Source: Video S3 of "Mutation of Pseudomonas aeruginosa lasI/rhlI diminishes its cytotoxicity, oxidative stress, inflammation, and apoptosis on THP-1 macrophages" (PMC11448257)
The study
The authors delete lasI alone, or lasI and rhlI together, in P. aeruginosa PAO1. These genes encode the synthases of two acyl-homoserine lactone quorum-sensing signals. They compare the mutants with PAO1 and with complemented strains in bacterial assays and in tests on macrophages.

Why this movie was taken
It is one of five matching movies, one per strain, used to measure motility in liquid. This one shows the double mutant ΔlasIΔrhlI in LB medium, no macrophages present. Single panel, 60× phase contrast, displayed in green; no fluorescent label is described. Imaris tracked the bacteria automatically in 2D. Lines are tracks coloured by time (blue/purple early, red late), and the whole set is drawn in both the first and last frames. Magenta circles probably mark positions detected in the current frame (not stated). 51 frames; the printed clock runs 0 to 7.094 s, about 0.14 s per frame (methods say 0.153 s, 7.8 s in total). Scale bar 15 µm.

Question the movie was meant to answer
How do bacteria of this strain move in liquid medium, in speed, path shape and displacement?

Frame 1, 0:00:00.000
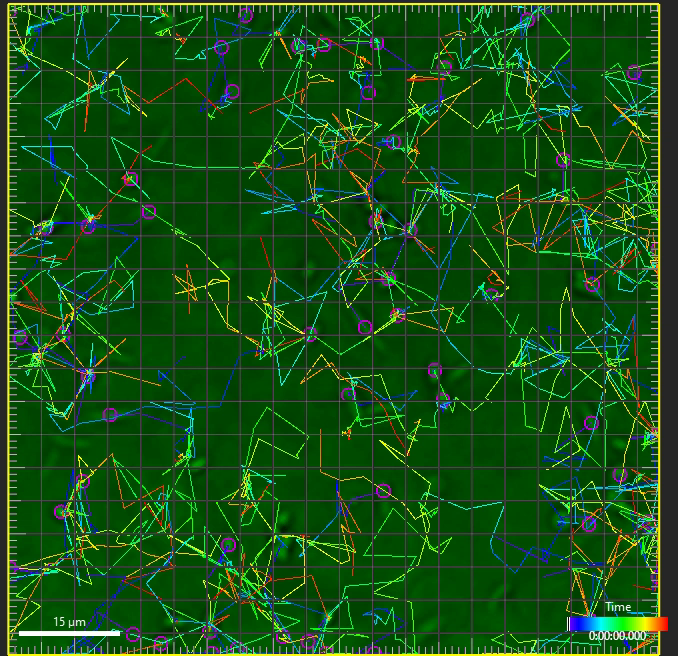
These are *Pseudomonas aeruginosa* cells, rods about 1.5-3 µm long that normally swim by rotating a single polar flagellum, powered by ion flow through the motor's stators. In other work, wild-type cells run, pause and reverse as the motor switches direction, with runs in bulk liquid near 59 µm/s (PMC6759568). LasI and RhlI normally make 3-oxo-C12-HSL and C4-HSL, which activate LasR and RhlR as the population grows. This double mutant can make neither signal, so the movie asks whether its cells still swim, and how fast, straight and far. Rhl-controlled rhamnolipids matter mainly for swarming on surfaces, so swimming in LB need not be lost.

At time zero the bacteria are sparse: most lie singly and a few sit in small clusters. Some are compact and sharp, others are faint smears about twice a cell's length, as expected if they are out of focus or swim during the exposure. One still cannot prove which are swimming. The tracks already drawn cover the coming 7 seconds: many tangle around one spot, suggesting cells that are attached or jiggling by Brownian motion, while others zigzag across 10 µm or more, as swimmers might. However, some single straight segments exceed 10 µm, which in one 0.14 s step would mean over 70 µm/s, and star-like spokes radiate from fixed spots. Both probably include links between different cells, so the bodies must be checked against the lines.

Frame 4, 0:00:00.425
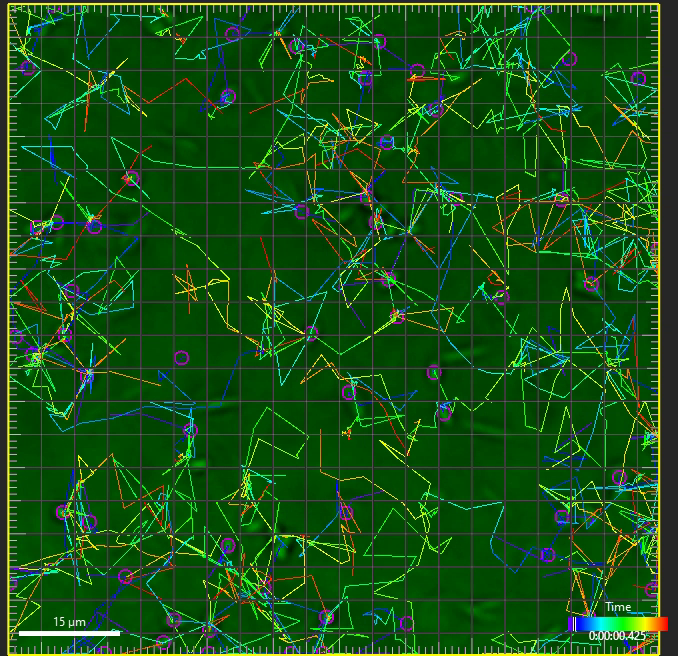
The population is already splitting into cells that stay put and cells that swim. About a dozen rods hold within roughly 1 µm for all 0.43 s, including several at the hubs of the star-like tracks. They are probably attached, or suspended with idle motors. A stationary hub supports the earlier suspicion that the spokes join it to passing neighbours.

Between these fixed cells, faint rods turn up in new places from one frame to the next, many as elongated smears longer than a cell, as expected if they swim during the exposure. The clearest crosses the left half along its own long axis, visible at all four time points and covering about 15 µm, near 35 µm/s, within the usual range for polar-flagellum swimming. The tracker circles it only at the first two of these time points, so a missing circle does not mean a lost cell. Some double-mutant cells therefore still swim without LasI and RhlI signals.

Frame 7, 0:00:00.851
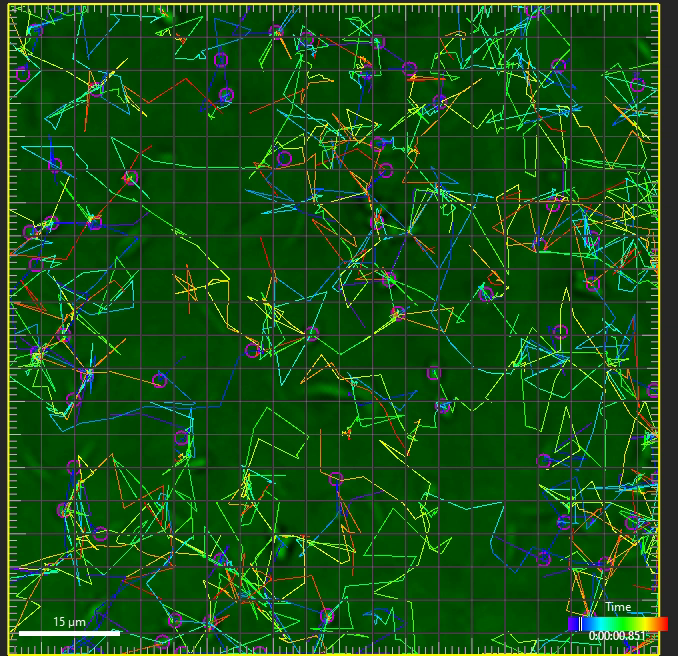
The two groups persist: some double-mutant cells stay anchored or idle while others swim fast. The rod that set out across the left half keeps its course, adding about 17 µm in 0.43 s, near 40 µm/s, with its body in line with its path. Two neighbouring rods in the sparse right half stay within about 1 µm throughout. Past them, faint elongated cells are displaced by about 7-8 µm in one step, roughly 50-60 µm/s if each pair of images is one cell. Such motion is consistent with propulsion by a polar flagellum and too fast for diffusion, and the fixed neighbours argue against bulk flow.

These fast, blurred cells mostly carry no circle, so the tracker misses part of the swimming population, besides making false links. One detection elsewhere instead creeps steadily about 2.5 µm over 0.43 s, near 6 µm/s, more than Brownian motion would usually give. It may be a slow swimmer or one travelling obliquely in depth. Losing both signals therefore leaves the motor working in at least some cells, but without PAO1 alongside, this cannot show whether speed is altered.

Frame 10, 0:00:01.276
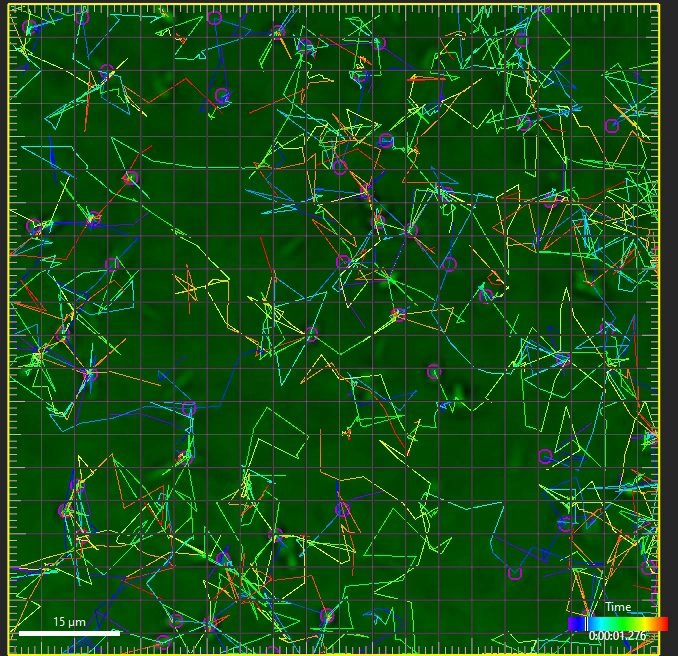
Swimming by part of this population is now well supported, because two faint rods hold their course through four successive time points. One is the rod followed since the start: it heads past the pair of stationary rods, covering roughly 20 µm in 0.43 s, near 47 µm/s, which brings its nearly straight run to about 52 µm in 1.28 s. The other, in the sparse area nearby, travels about 13 µm at right angles to it, near 30 µm/s with uneven steps. Two directions at once, beside a neighbour that holds within about 1 µm, point to each cell's own flagellar thrust rather than flow. Neither cell visibly reverses, so each may be within a single run; the uneven steps could be brief slowing or movement in depth.

The first swimmer is circled just once in this interval and the second never. As the first reaches the pair, the lower resting rod loses its circle where the two bodies overlap. Missed swimmers and lost resting cells would both distort the double mutant's measured speed and displacement.

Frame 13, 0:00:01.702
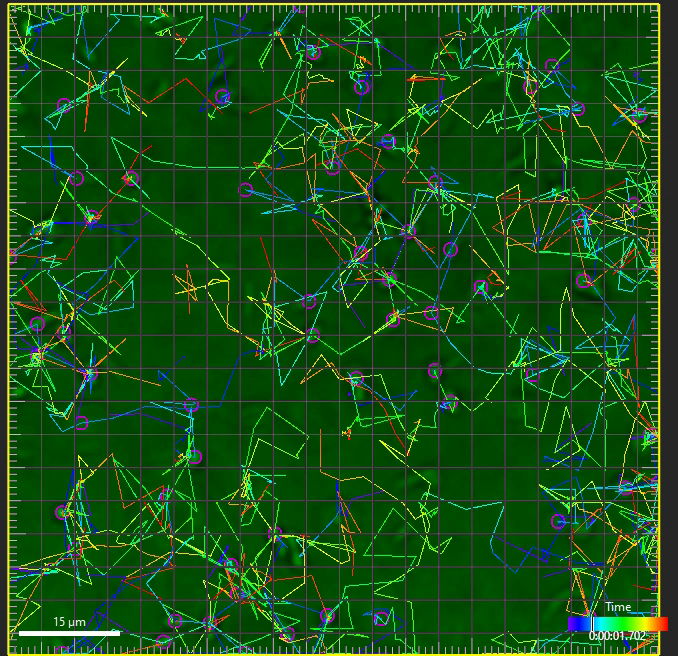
The resting rods stay put while others come and go around them. The lower rod of the resting pair is circled again in the very next frame and stays within about 1.5 µm. Its earlier disappearance was therefore a lost detection, not departure. A resting cell in the right half likewise holds its place throughout but is circled only in the last two frames, so a track starting there need not mean a cell arrived.

One detection in the upper centre advances about 5 µm, then turns back about 3.5 µm in the next step, near 34 and 25 µm/s. In other work, a polar motor switching direction makes *P. aeruginosa* back up this abruptly, so this could be a reversal. It happens beside a crowded track hub, though, and a link between different cells would draw the same corner. Swimming itself continues: a faint elongated rod above the resting pair appears at four successive time points along one heading, about 18 µm in total and near 43 µm/s, so propulsion is better shown here than reversal.

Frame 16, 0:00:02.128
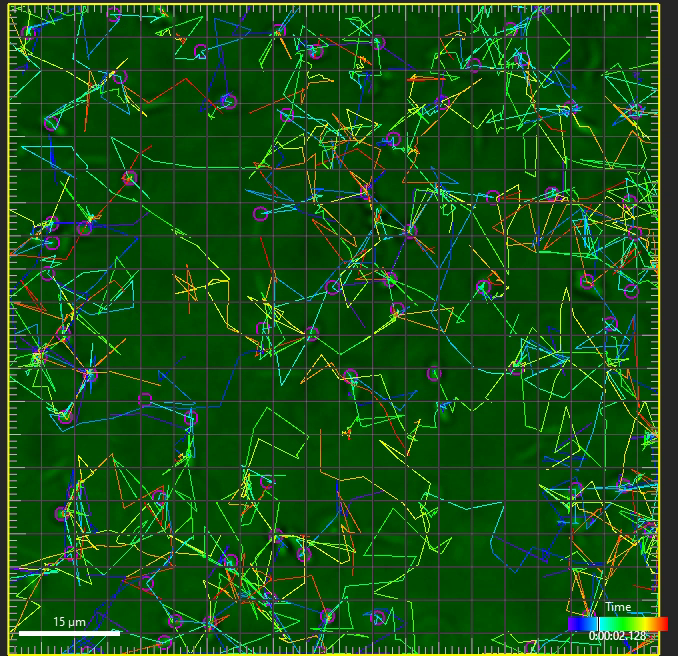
The double mutant remains a mix of resting cells and swimmers. In the upper right, an elongated rod swims diagonally through all four time points, covering about 19 µm in steps of 5-7.5 µm, near 45 µm/s, with its body along its path as polar-flagellum thrust predicts. A second, shorter-looking rod beside it moves the opposite way, only about 3 µm in one step and 2 µm in the next, roughly 15-20 µm/s. Two speeds and two directions side by side again argue against flow; the slower cell may turn its motor more slowly or travel partly in depth.

Several resting rods shift only about 0.3-1 µm in 0.43 s, with no shared direction. Simple diffusion moves a freely suspended rod this size by about 0.6 µm in that time, so many may be floating with idle motors rather than firmly attached; the stillest could be either.

Detection still flickers: the lower rod of the resting pair loses its circle again while its body is plainly present, and a dark rod at lower centre, already present, gains one. Short tracks therefore need not mean brief swimming, and no reversal is clear here.

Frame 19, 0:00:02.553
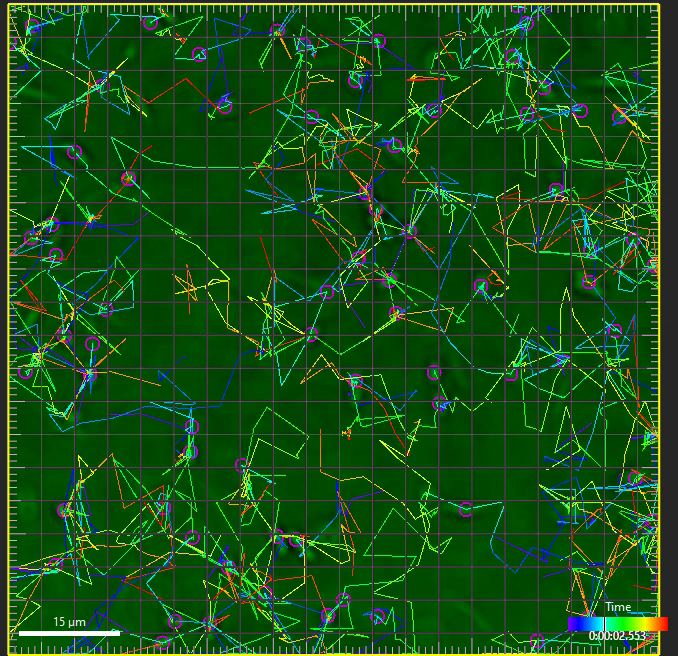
The double mutant still contains both behaviours, and this interval offers cleaner cases of swimming. In the sparse area below the resting pair, an elongated rod is visible at three time points in steps of about 5 and 7 µm, near 43 µm/s, with its long axis along its path and circles on the last two. With few neighbours nearby, a false link is unlikely, so flagellar thrust probably drives it. A second detection leaves the resting pair's side at about 16, then 24 µm/s, and a compact pale body sits under it, so this is probably a slower swimmer coming into focus.

In the upper left, a sharp rod creeps along its own axis by about 1-2.5 µm per step, near 12 µm/s. A track jumps about 7.5 µm onto it and then almost stops, but the rod lay within 2 µm of that point one frame earlier. That jump is therefore a link between two cells, not a run that ended in a motor pause.

Meanwhile many hub cells stay within about 0.6 µm. The lower rod of the resting pair is circled again, supporting detection loss rather than departure.

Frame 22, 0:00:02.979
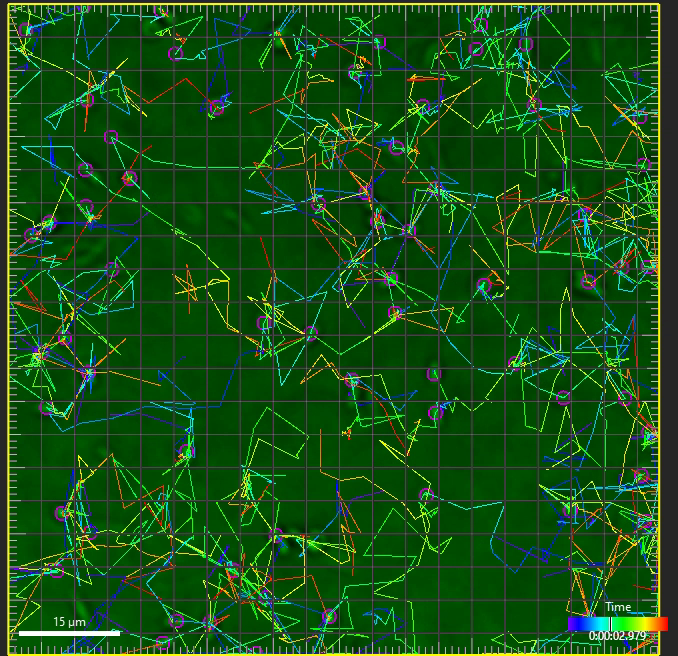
The fast double-mutant swimmer below the resting pair does not stop, although its track does. Its elongated body passes over a round, out-of-focus resident cell and runs on toward the upper left in steps of about 7 µm, near 50 µm/s. The tracker instead drops onto the resident, which has lain near that spot since the start, so the two short steps that follow are the resident's own jiggling and not a motor pause. The slower swimmer that left the pair's side keeps going too, at about 2-4 µm per step, near 20 µm/s.

In the upper left, the sharp rod does slow down: it moves about 2 µm, almost nothing, then about 1 µm. At this scale drag leaves no coasting, so a brief drop in motor speed would halt it at once; brushing the glass could too.

Nearby, one hub cell stays circled while each of two spoke ends is circled in turn. One cell cannot be in both places, so those spokes are false links, perhaps made as a swimmer passed. In the resting pair, the lower rod drifts about 1.4 µm while its neighbour barely moves, so it is probably unattached.

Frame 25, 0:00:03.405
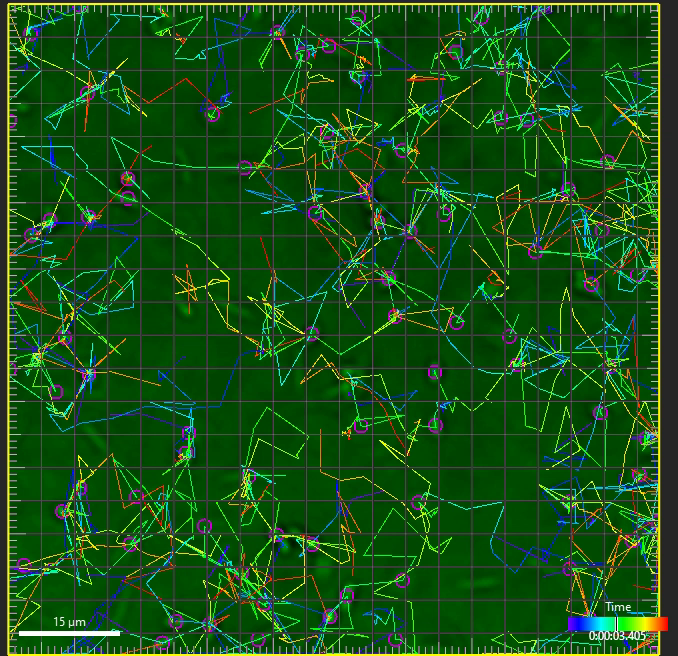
Two double-mutant cells in the upper left now give the clearest tracked evidence of swimming. One detection leaves the end of a suspect spoke and covers about 20 µm in 0.43 s. Its three steps of 6-8 µm curve gently and average near 48 µm/s, with a faint body under it. The second is the sharp rod that had nearly stalled: it runs again on a nearly straight course of about 2-2.5 µm per step, near 16-18 µm/s, past a hub cell that barely moves. Its body stays in focus and lies along its path. Different speeds beside that still cell again rule against flow; flagellar thrust probably drives both. Slower motor rotation, or swimming close to the glass, could explain the second.

Below the resting pair, the round resident only drifts by about 1-1.5 µm, as an idle suspended cell would. The lower rod of the pair moves away from its neighbour, about 1.5 µm, perhaps more than diffusion alone.

To the pair's left, a detection jumps about 7 µm while a body remains behind, probably another false link.

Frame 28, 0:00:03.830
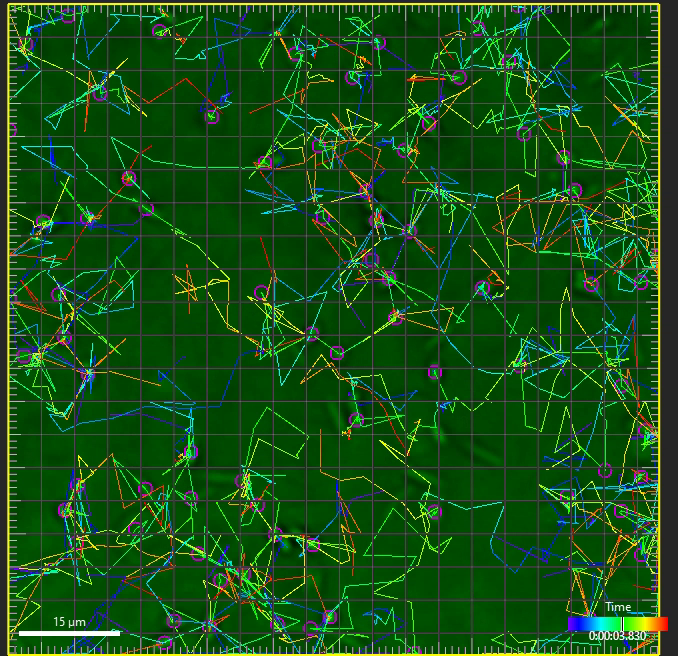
Some swimmers slow down in this interval while others carry on, so the double mutant's motion looks intermittent. The fast upper-left cell, recently near 48 µm/s, makes one more step of about 5 µm and then stays within about 1 µm. A sharp rod stands out there at the end, and no body was visible at that spot before it arrived, so it has probably stopped rather than been swapped for a resident. A motor pause or contact with the glass fits. Its slower companion also almost stalls, moving under 1 µm in one step, then advances about 2 µm in the last.

Below the resting pair, an uncircled elongated body appears to shift about 5-6 µm along its own long axis in one step, near 40 µm/s, as expected of polar-flagellum thrust. The lower rod of the pair drifts farther from its neighbour, now well outside its starting place, so it is suspended rather than attached.

To its left, a detection jumps about 6 µm and back while a body stays put: probably a false link, not a reversal. The round resident wanders about 2-3 µm without swimming.

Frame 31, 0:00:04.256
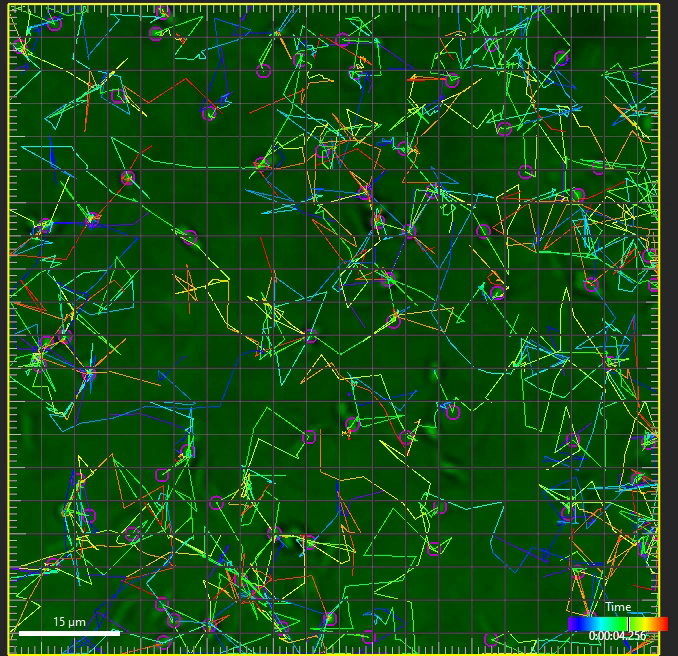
The slower upper-left double-mutant cell resumes swimming after its near-stall. It covers about 8 µm in 0.43 s on nearly the same heading, with steps equal to roughly 21, 24 and 13 µm/s, and its sharp body lies along its path under each detection. This is a well-supported run, pause, run. The motor may have stopped and restarted in the same direction, because in so short a pause Brownian rotation would turn a rod only modestly. The body stays in focus through the stall, which makes an excursion in depth unlikely. Its faster companion stays where it stopped, within about 0.5 µm per step, so its pause is longer.

The upper rod of the resting pair holds position and the lower one shifts only slightly, although both are uncircled at the end. The upper rod's track jumps about 6 µm to a new detection while its body remains behind, so this is a false link. Below them, a faint elongated body appears displaced sideways to its long axis, which polar thrust would not produce. Two elongated bodies are visible there at once, so different cells are likelier than a turn.

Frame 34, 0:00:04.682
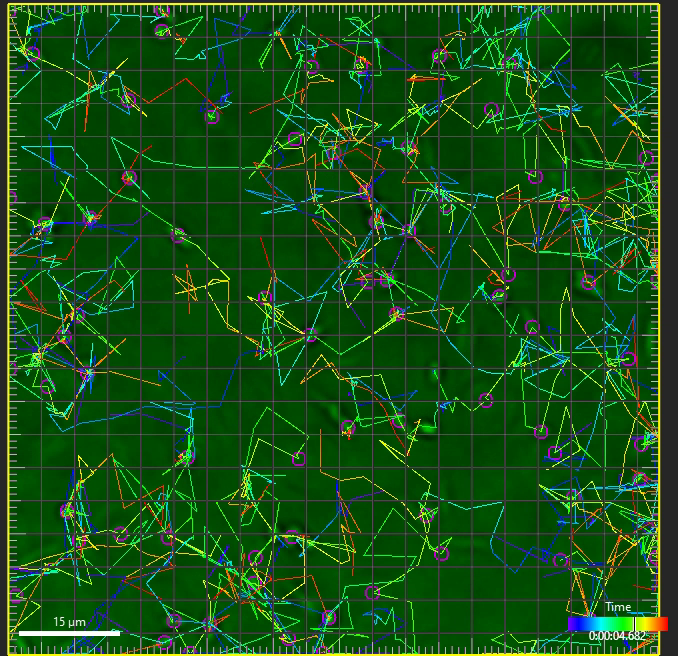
The slower upper-left double-mutant cell now backs up along its own path. Its sharp body moves back in two steps of about 1.3 and 2 µm, near 10-14 µm/s, then regains about 2 µm the following frame. A polar flagellum switching direction makes a rod retrace its path like this, and diffusion should give only about 0.35 µm per step, so a brief reversal is likely. Its faster companion, stopped for about 0.7 s, moves off again in a new direction by about 3 and then 2 µm, so its motor had probably paused rather than the cell being stuck for good.

Right of centre, another rod speeds up past a resting neighbour, with steps of about 3.5, 5 and 7 µm, or 24 to 48 µm/s, and its body stretched along its path. One track stays behind and credits it with only 7 µm instead of 16, so linking here hides a fast swimmer.

The resting pair remains, uncircled throughout. The lower rod's outline turns without the cell leaving, which fits rotational diffusion of a suspended cell. The track wrongly taken from its neighbour zigzags 2-3 µm per step without a clear body, which is probably tracking error rather than repeated reversals.

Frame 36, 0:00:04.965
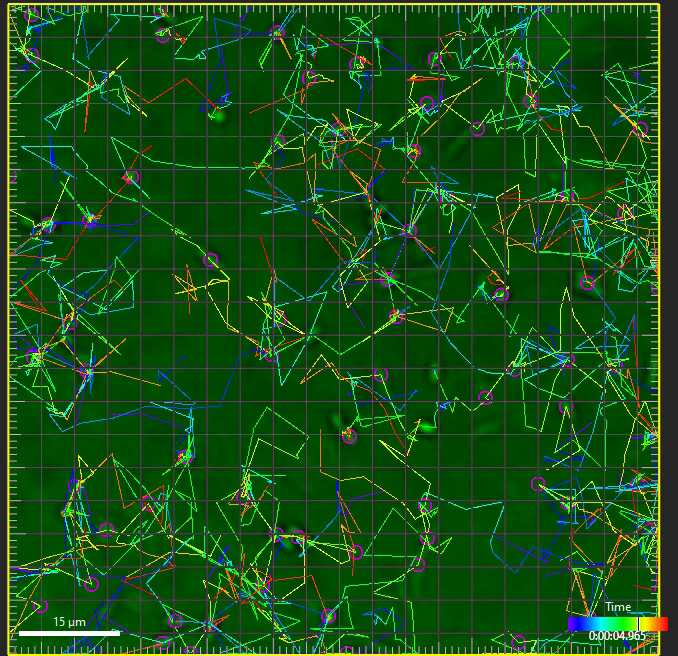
The slower upper-left double-mutant cell swims forward again, completing a run, a brief back-up and a new run. Its sharp body makes two steps of about 2.5-3 µm, near 20 µm/s, close to its original heading. A polar motor that switched direction and then switched back would do this, and because the body itself was visible at every step, wandering of the detection is an unlikely explanation. Such back-ups would cut net displacement more than path length. The companion that had paused probably keeps accelerating, at about 2.5-4 µm per step, though another small body nearby makes its identity less certain.

Right of centre, the fast rod runs on by about 8 and then 5 µm, near 60 and 35 µm/s. In the lower centre, another detection advances about 8 µm in 0.28 s on a nearly straight course, near 28-33 µm/s; fairly even steps favour one swimmer, though it is nearing a crowded hub.

Several hub cells meanwhile hold within about 0.5 µm, and the resting pair remains although still uncircled. A bright rod in the upper left shifts about 1 µm and loses its circle while plainly present, so idle cells are still being dropped from the tracking.

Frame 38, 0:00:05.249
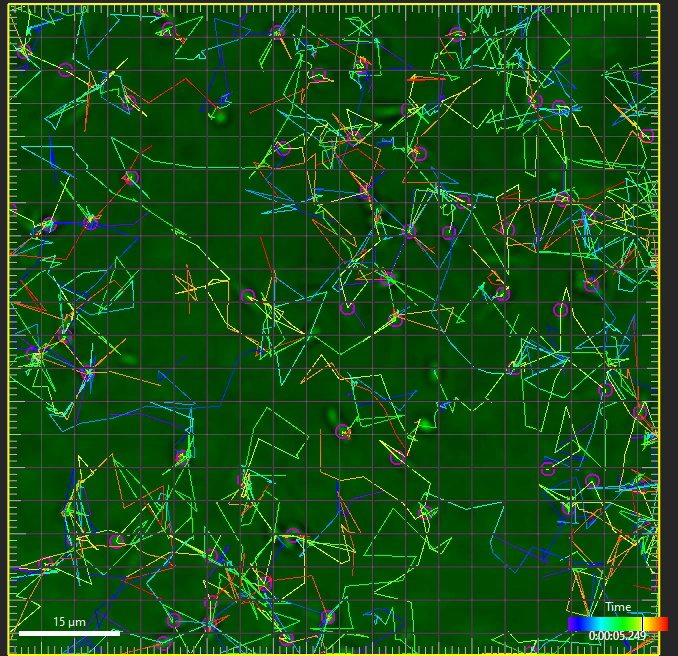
The slower upper-left double-mutant cell keeps running. Its body continues along its course in steps of about 4 and 3.5 µm, near 29 and 25 µm/s, without a turn. With the last interval, that makes four forward steps in a row, as expected if the motor holds one direction.

In the lower centre, a rod swims through the crowded hub in steps of about 6.5-7 µm, near 46 µm/s, with an elongated body along its path. Several cells were circled there, so the track leading to it remains uncertain although the swimmer itself is visible. Right of centre, the fast rod still holds its heading, about 6-6.5 µm per step, near 45 µm/s.

A long rod in the upper centre lies on the course of the cell that had paused in the upper left. It advances about 4.5 and then 4 µm, near 30 µm/s, so it is probably that cell swimming on. A shorter pale rod at left shows up uncircled and probably swam in or came into focus. The upper resting rod and several hub cells barely move, again arguing against flow.

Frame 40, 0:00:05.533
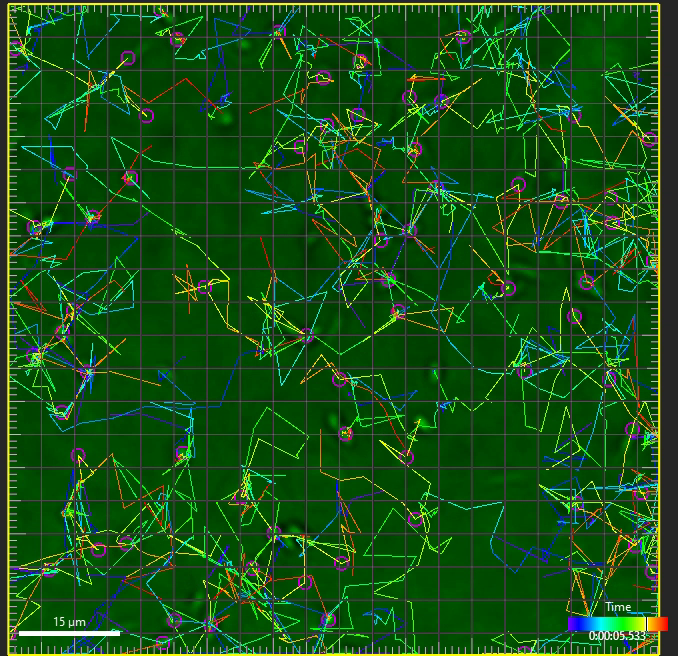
The upper-left double-mutant swimmer keeps its run, although its track does not. Its body advances about 4.5 and 3.5 µm, near 32 and 25 µm/s, on the same heading, and reaches a resting hub cell. The next detection assigned to it lies about 5 µm off that course, where no rod is visible, so the apparent sharp turn is a false link.

The long rod of the upper centre also moves on rather than vanishing: its body is displaced about 4.5 µm per step, near 32 µm/s, rising slightly from its earlier line. Both cells show sustained thrust over several steps at moderate speed.

Right of centre, a detection advances about 3.5 µm and returns about 4.5 µm, near 25 and 32 µm/s. A motor reversal could do this, but a faint elongated body passing nearby could equally have captured the link. A similar hairpin below the resting pair has no clear body.

A lower-centre rod stays while its detection shifts nearly 3 µm off it, so that displacement is not propulsion.

